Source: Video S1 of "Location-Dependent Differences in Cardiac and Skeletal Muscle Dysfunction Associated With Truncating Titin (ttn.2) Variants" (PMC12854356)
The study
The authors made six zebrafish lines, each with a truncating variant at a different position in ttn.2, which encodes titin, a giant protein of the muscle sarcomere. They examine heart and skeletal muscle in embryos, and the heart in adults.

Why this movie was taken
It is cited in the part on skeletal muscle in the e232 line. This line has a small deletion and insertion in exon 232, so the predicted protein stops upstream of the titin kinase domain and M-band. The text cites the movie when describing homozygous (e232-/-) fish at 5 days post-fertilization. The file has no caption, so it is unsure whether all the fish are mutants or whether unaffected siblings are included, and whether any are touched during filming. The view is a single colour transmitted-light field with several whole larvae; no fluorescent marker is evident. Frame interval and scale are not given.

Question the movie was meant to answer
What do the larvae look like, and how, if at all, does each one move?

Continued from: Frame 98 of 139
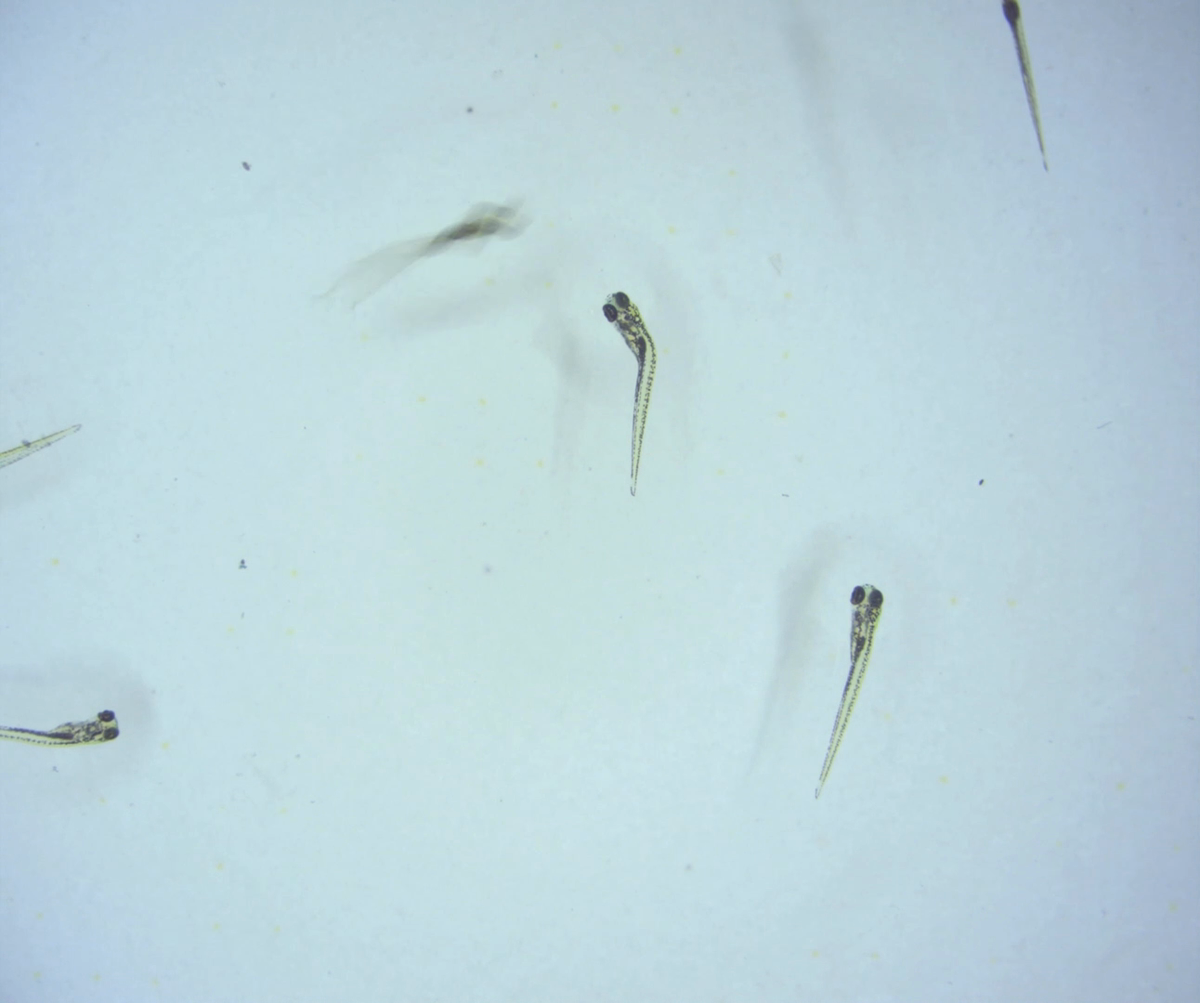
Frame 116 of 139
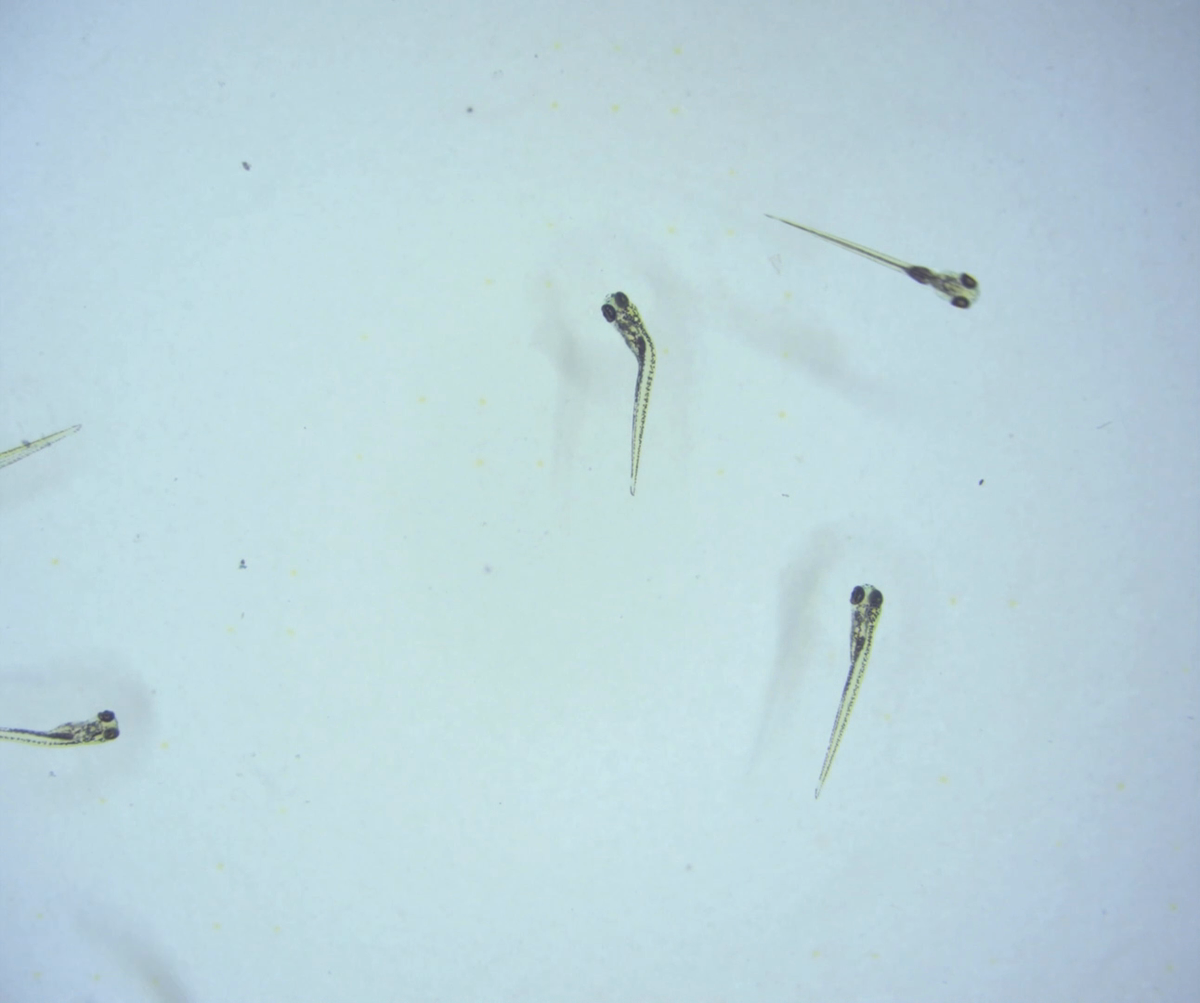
The upright larva completes its sharp turn with a glide, then fires a second bout that carries it past the central larva. By frame 101 its tail is straight, so its flank fibres have relaxed, and it slips forward in shrinking steps through frame 109. At frame 110 its tail is blurred into beats again; by frame 113 it has advanced about 1.2 body lengths and veered about 30° to its right, then coasts, back-up. The other upright larva's tail blurs at the field edge at frame 101 as it leaves.

The central larva keeps its bend and position as the swimmer passes about half a body length from its head. This flow neither displaces it nor evokes a stroke, so its threshold may be high or the disturbance weaker than before. The swimmer has a broad, compact dark patch behind its head, probably the pigmented cover of an inflated swim bladder. The central larva has only a slimmer streak there, consistent with an uninflated bladder and poor buoyancy, though its tilt could narrow the patch. The tilted larva, seen more nearly from above, also has a much smaller patch, which makes tilt alone a weaker explanation. Those two and the larvae at the left edge stay still.

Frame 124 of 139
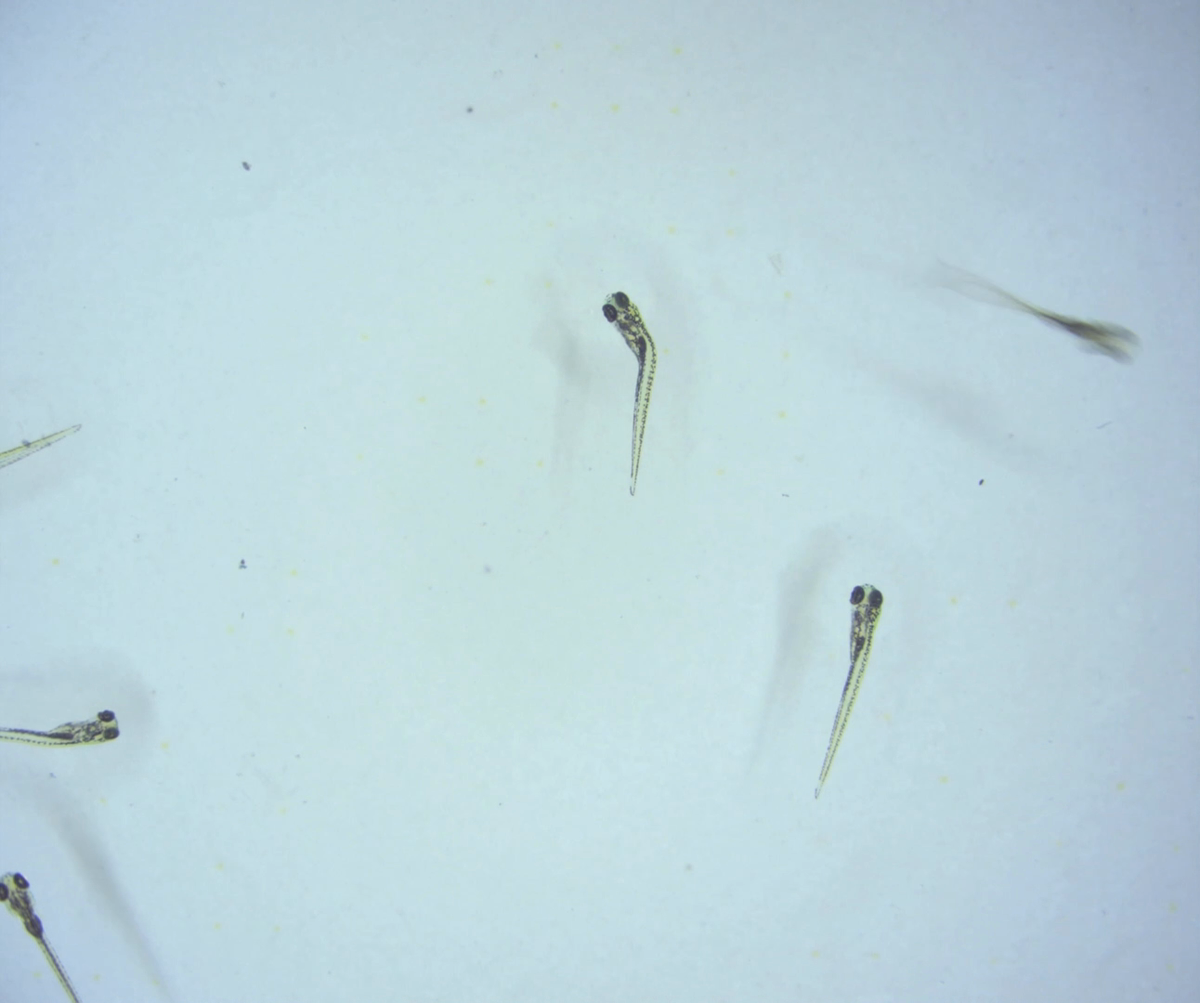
The upright larva near the central one coasts, then fires another strong bout, while a second back-up larva enters near the lower edge. After slipping forward about 10% of a body length through frame 122 with its tail straight, the first has begun beating by frame 123 and gains roughly two thirds of a body length by frame 124, with little change of heading. Its tail and snout blur into opposing fans around a sharper waist, as expected when left-right flank contractions make the head recoil against the tail.

The newcomer, whose blurred head appears at frame 117, is straight by frame 119 and glides with shrinking steps. It does not restart when the other does, so this bout was probably spontaneous. It too has a compact dark patch behind the head, again linking a probable swim bladder with upright posture.

The central and tilted larvae and those at the left edge stay still. The newcomer passes within a body length of the curved edge larva without evoking a stroke, so such flow may be below its threshold, or its motor output weak.

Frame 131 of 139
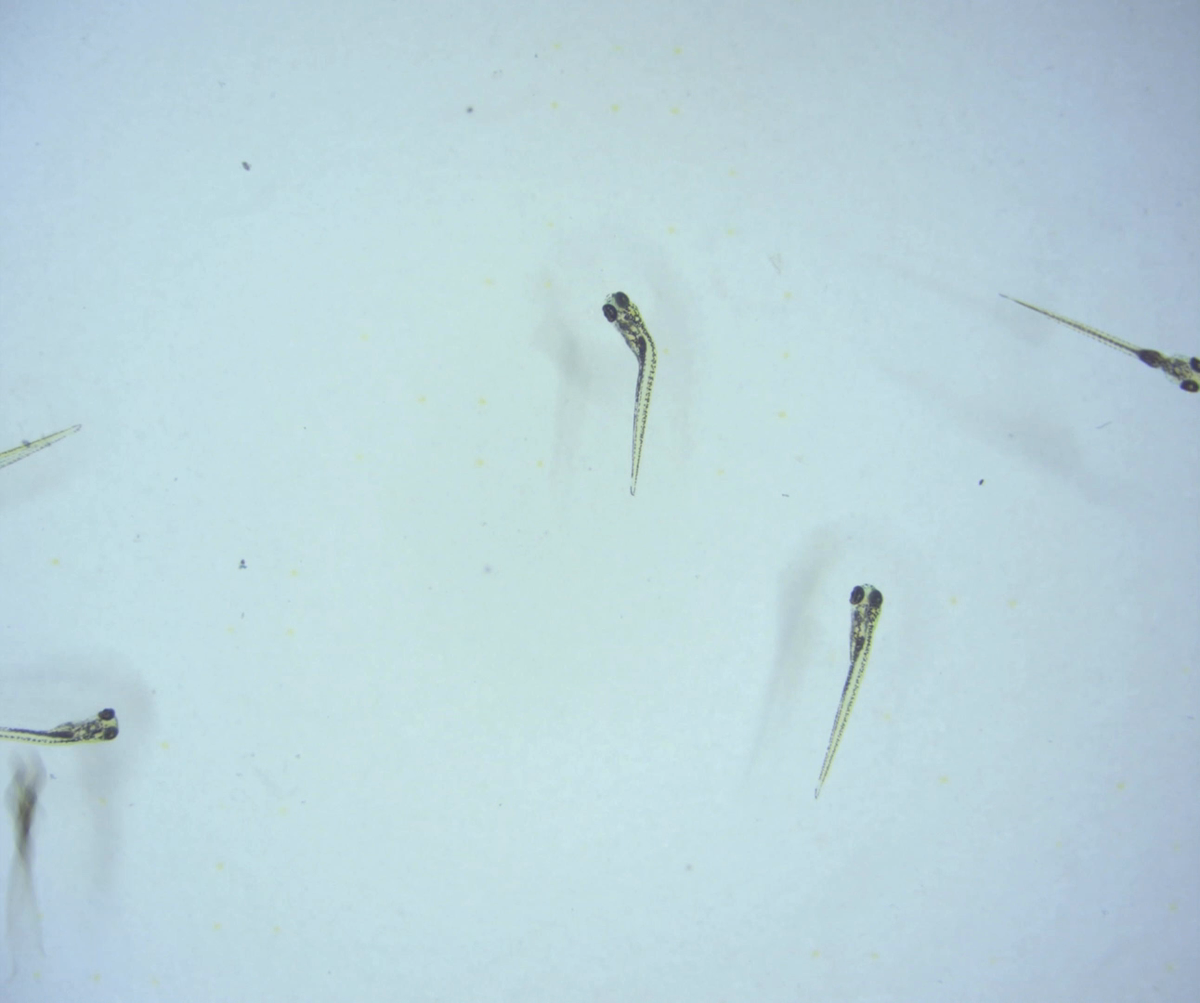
The two back-up swimmers are at opposite phases: one relaxes into a glide while the other starts a new bout. The upper one's tail is straight by frame 125, so its flank contractions have ended, and it slips forward another fifth to a quarter of a body length in shrinking steps. Its compact dark patch behind the head is now clear, supporting an inflated swim bladder and good balance.

The newcomer barely moves through frame 129, then its head blurs and its tail fans at frame 130 as it turns about 35° to its right. By frame 131 it is still beating and has gained about half a body length. The glider does not join in, so this bout was probably spontaneous or locally triggered.

The newcomer's snout now lies close to the curved edge larva's trunk, a closer disturbance than before, yet that larva shows no clear bend or displacement. Contact is unproven, and a response could still follow. The central and tilted larvae remain motionless.

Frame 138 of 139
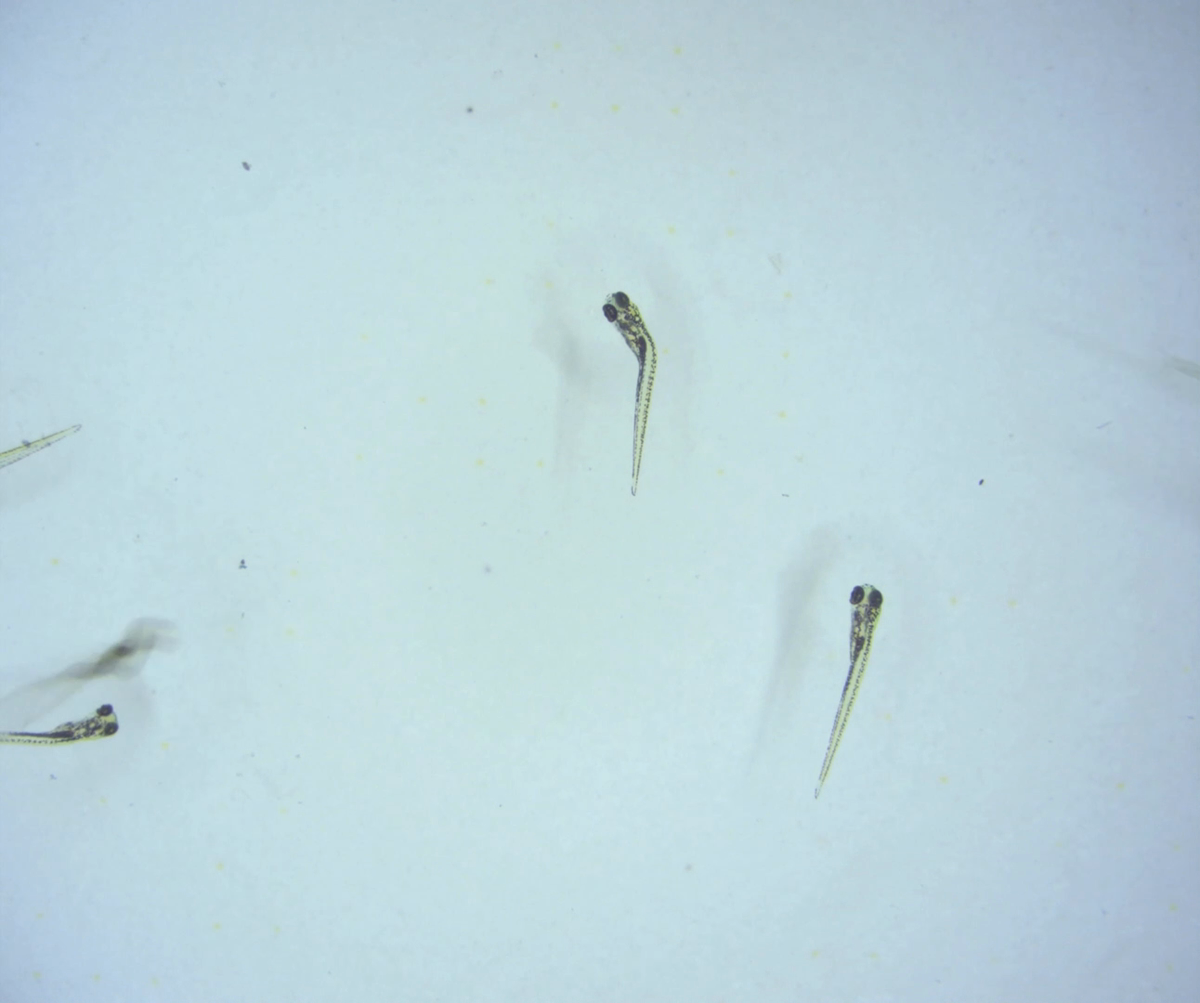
The newcomer glides across the curved edge larva, rests, then makes a fast right turn, so its trunk muscle can bend it sharply within frames of relaxing. Its tail straightens by frame 133 and it stops back-up, its body crossing the edge larva's trunk without pushing it aside, so the two probably lie at different depths. At frame 137 one exposure holds both its resting and bent bodies; by frame 138 it has turned about 60° and its head is roughly two thirds of a body length away, still beating. The other swimmer restarts at frame 136 and leaves, tail fanned. Starts one frame apart could mean a shared trigger or chance.

The edge larva shows only a slight head roll, probably displaced water, so even this close passage evokes no clear stroke. The central and tilted larvae stay still. Both have shown brief, inefficient efforts, arguing against complete paralysis; weak muscle, fixed curvature, poor balance or low motor drive could each contribute, and genotype remains unmarked.

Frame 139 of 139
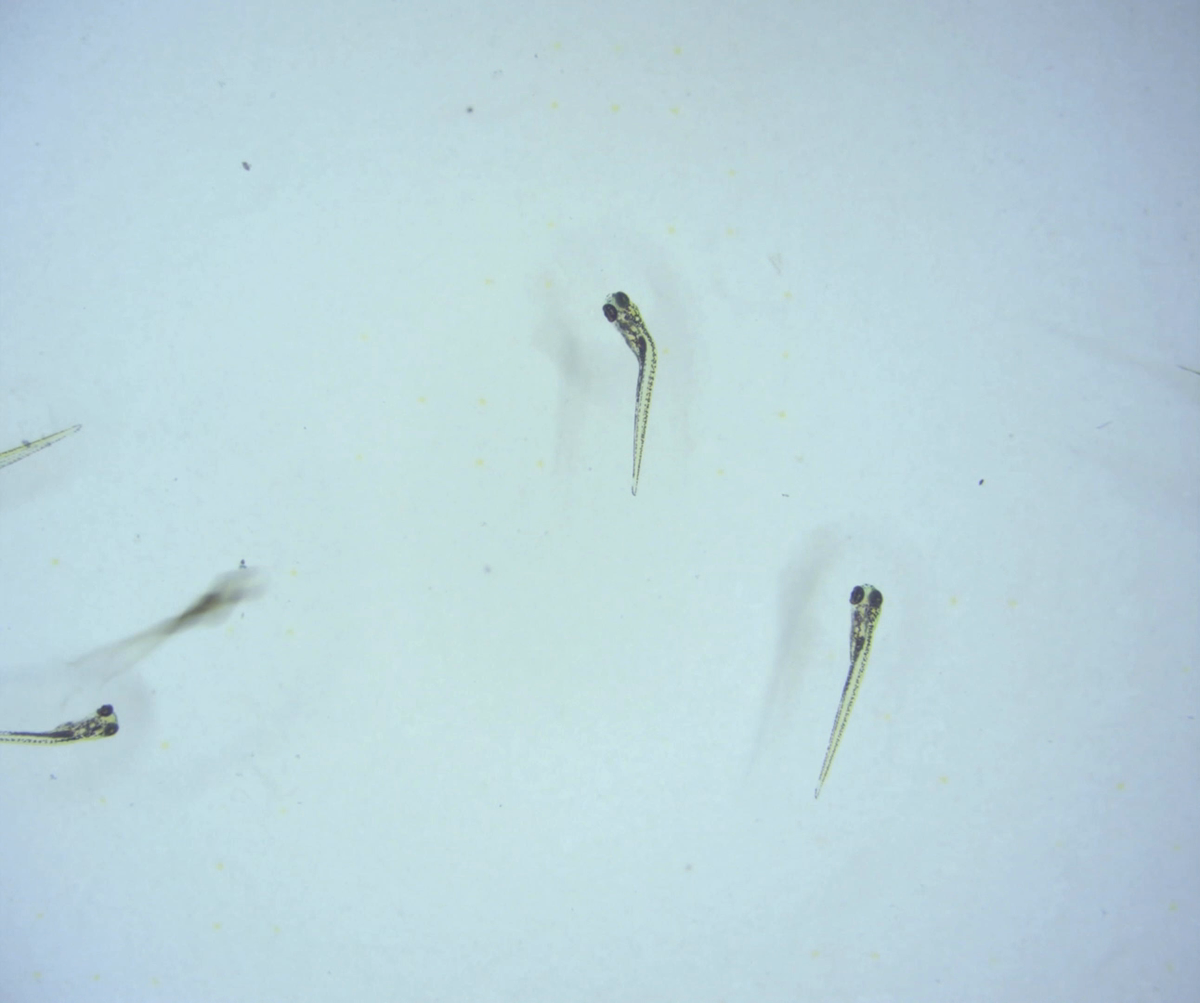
The newcomer turns its bend into thrust: spinal circuits now drive its flanks alternately, carrying it about half a body length away from the curved edge larva with almost no further change of heading. Its tail and head blur into opposing fans around a sharper waist, so it is beating rather than gliding. The other swimmer leaves only a sharp tail tip in view, so its beating has probably ended.

The edge larva does not move as this wake forms beside its head, so no delayed response has appeared, and the central and tilted larvae also hold still.

The movie thus ends with two behaviours: back-up larvae that swim in repeated, strong bouts, and curved or tilted larvae that rarely move and gain little distance. That would fit weakened trunk muscle from truncated titin, with balance and buoyancy problems possibly adding to it. But genotype is unmarked, and neither force nor sarcomere structure is visible, so the cause remains an inference.

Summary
Larval trunk muscle turns spinal motor bursts into left-right bending, while balance reflexes and buoyancy keep the back up. Titin centres the thick filaments in each half-sarcomere and gives it spring. Frame interval is unknown, so times are frame numbers.

Back-up larvae swam in repeated beat-and-glide bouts. Their tails blurred into fans (42, 59, 139) and then straightened as the flank fibres relaxed (44, 77, 116). They also made fast turns (74, 97–98, 137–138). Some starts coincided (6, 29, 41, 74), but others were solitary (50, 63, 91, 97), so a single shared trigger cannot explain all of them.

The curved central larva made brief, weak efforts (60–61 possibly, 75–77, 82–85). The last began before the swimmer beside it moved, so it was probably the larva's own contraction. It moved only about a quarter of a body length headward overall and kept its bend. The tilted larva made one clear effort (13–20), gaining about 15% of a body length, then drifted closer to back-up without a visible stroke and stayed still. The curved larva at the edge made no clear stroke, rotating only by a few degrees, and only the tail of another still larva was visible.

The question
The movie answers this partly. It clearly shows two kinds of larvae. Some are straight, back-up and probably have an inflated swim bladder; they swim in strong, repeated bouts and turn sharply (frames 41–44, 58–59, 74–77, 97–98, 110–116, 137–139). Others are tilted, with a mild to marked bend; they rarely move and gain little distance (13–20, 75–77, 82–85), and stay still during most nearby bouts. The movers among them are not fully paralysed. In earlier zebrafish lines, homozygous truncations in the C-terminal part of the same gene (then called ttna) left embryos entirely unable to move at 3 days, with disordered skeletal sarcomeres (PMC4720518), while another such line had reduced motility (PMC7912658). Impaired swimming in e232-/- larvae would fit the second group here, in a form milder than paralysis. But genotypes are unmarked and no deliberate touch is visible. The movie therefore cannot assign either behaviour to the mutation, or separate weak muscle from poor balance, buoyancy or motor drive.

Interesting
1. The swimmers show a broad dark patch behind the head, probably the swim bladder. It is roughly half as large or less in the central and tilted larvae (62, 74, 91), and only a slim wedge when the tilted larva lies side-on (16–17). Larvae first inflate the bladder by swimming up and swallowing air (PMC10281257), and mutants of the other zebrafish titin gene have bladder defects with reduced mobility (PMC7912658). Failed inflation could therefore follow from weak swimming, and would itself cause tilting. Confidence is moderate, since pigment only stands in for gas. Side-view imaging, genotyping and a test of surface access would help.

2. The central larva's bend, about 35° at rest, flattened during its efforts (to roughly 23–30°, measured partly through blur) and returned within a few frames. Its eye spacing changed too little to show that rolling alone explains this. That suggests a fixed ventral curvature that yields slightly to movement, rather than a sustained contraction. Confidence is low to moderate. Anaesthesia should leave a structural bend unchanged; skeletal staining and muscle birefringence could then seek its origin.

3. The central larva's first two movements followed a neighbour's arrival or burst, but the third began at frame 82 while that neighbour was still, in the frame when a more distant swimmer turned. Later passes evoked none (110–116). It may therefore start bouts itself or share a trigger with the swimmers, and yet turn them into little thrust, which would place part of the fault downstream of motor drive. Confidence is low, because the trigger is unseen and one exposure hides the order of events. Controlled water jets with high-speed filming and motor nerve recording, plus force measurement from directly stimulated trunk muscle, would separate sensing, drive and contraction.

